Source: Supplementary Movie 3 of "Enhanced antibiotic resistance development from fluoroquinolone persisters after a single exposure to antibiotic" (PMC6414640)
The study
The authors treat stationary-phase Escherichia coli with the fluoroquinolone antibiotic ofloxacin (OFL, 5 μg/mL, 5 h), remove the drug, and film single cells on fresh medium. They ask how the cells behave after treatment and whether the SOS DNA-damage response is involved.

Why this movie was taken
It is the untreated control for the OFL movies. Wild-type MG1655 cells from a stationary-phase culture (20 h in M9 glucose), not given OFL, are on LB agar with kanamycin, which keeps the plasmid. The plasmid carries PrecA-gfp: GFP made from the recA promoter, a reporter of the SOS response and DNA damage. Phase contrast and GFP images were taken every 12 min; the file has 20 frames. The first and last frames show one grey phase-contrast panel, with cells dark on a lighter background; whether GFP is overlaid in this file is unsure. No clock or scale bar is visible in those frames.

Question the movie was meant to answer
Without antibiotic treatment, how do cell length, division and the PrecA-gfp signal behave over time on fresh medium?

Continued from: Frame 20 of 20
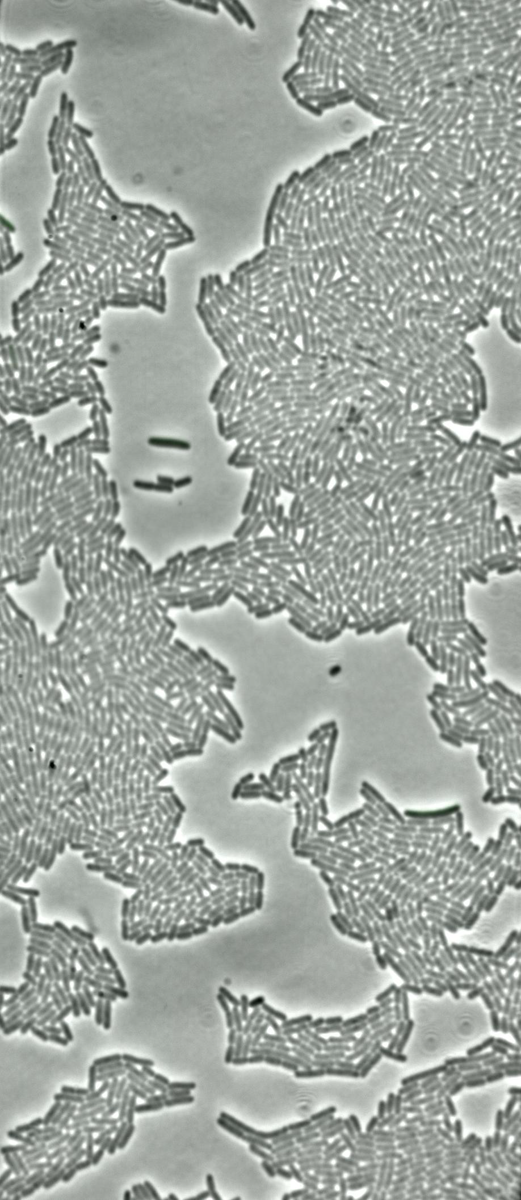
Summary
These untreated E. coli leave stationary phase by rebuilding mass, then coupling elongation to division. At 0 min most are short single rods. By about 36 min they have typically lengthened by a quarter without clear division, probably while restoring ribosomes and restarting replication. The first midcell septum is complete at about 48 min and many follow at 60-72 min, presumably driven by FtsZ; by 108 min many lineages are dividing again, some every 24-36 min, and form compact groups. Close relatives stay nearly in step at about 120-132 min. Elongation then pushes neighbouring groups together, bends their rows and, by 168-228 min, merges them into sheets that spread more slowly. Dark patches at the end may be cells overlapping under pressure.

Exit from lag is uneven. One dim rod lengthens by only about a fifth in 108 min, then speeds up, splits at about 180 min and has become four cells by 228 min, while the tiniest isolated cell never grows. PrecA-gfp rises modestly in much of the population, peaks at about 60-72 min and fades. The two brightest isolated cells elongate to about 2.4 and 3 times their starting length, do not visibly divide and then nearly stop.

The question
Without ofloxacin, most cells lengthen during the first hour (frames 1-5), divide from about 48-72 min (frames 5-7) and keep cycling without filaments accumulating (frames 10-20). Some rods stay long at first, but most later divide; packed descendants look shorter by frames 17-20. Mean PrecA-gfp over cells rises about fourfold to frames 6-7, then falls close to background by frame 15, as expected from brief basal transcription on regrowth followed by dilution, though bleaching may add to the fall. A few isolated cells become much brighter, then fade too.

The movie answers length and division clearly, but the reporter only partly: the overlay is weak, its display scale is unknown and dim cells may fall below its floor. The paper's control recovering on trace ofloxacin (Movie 4) shows a similar early rise and fade, whereas its OFL-treated cells (Movie 1) form long filaments with strong, sustained PrecA-gfp.

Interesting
First, the two brightest PrecA-gfp cells elongate without dividing and then stop, yet other cells among the brightest at 72 min divide at 120-132 min, and brightness did not predict elongation by then. Spontaneous damage with SulA-blocked division could explain the undivided ones, but high plasmid copy number is an alternative: bright cells also appear in the untreated ΔrecA movie (Movie 6) and in another recA-defective strain (PMC2994835), where SOS cannot be triggered. With so few cells, I am uncertain. A chromosomal reporter, constitutive control, and lexA(Ind-) and sulA mutants would help.

Second, cells in the same field first divide more than two hours apart. I am confident of the delay; different energy reserves, protein aggregates or replication states could set it, and aggregate clearance has been linked to delayed regrowth in other E. coli (PMC8858994). The inert tiny cell might instead be dead or, lacking the plasmid, stopped by kanamycin. ATP and aggregate reporters, viability dye and kanamycin-free agar would separate these.

Third, dark patches appear inside merged sheets in frames 19-20. Pressure may be lifting cells into a second layer, as in other microcolonies (PMC4208374); I am moderately sure, since local death could also look dark. Confocal stacks with a membrane dye, on agar of different stiffness, would test this.

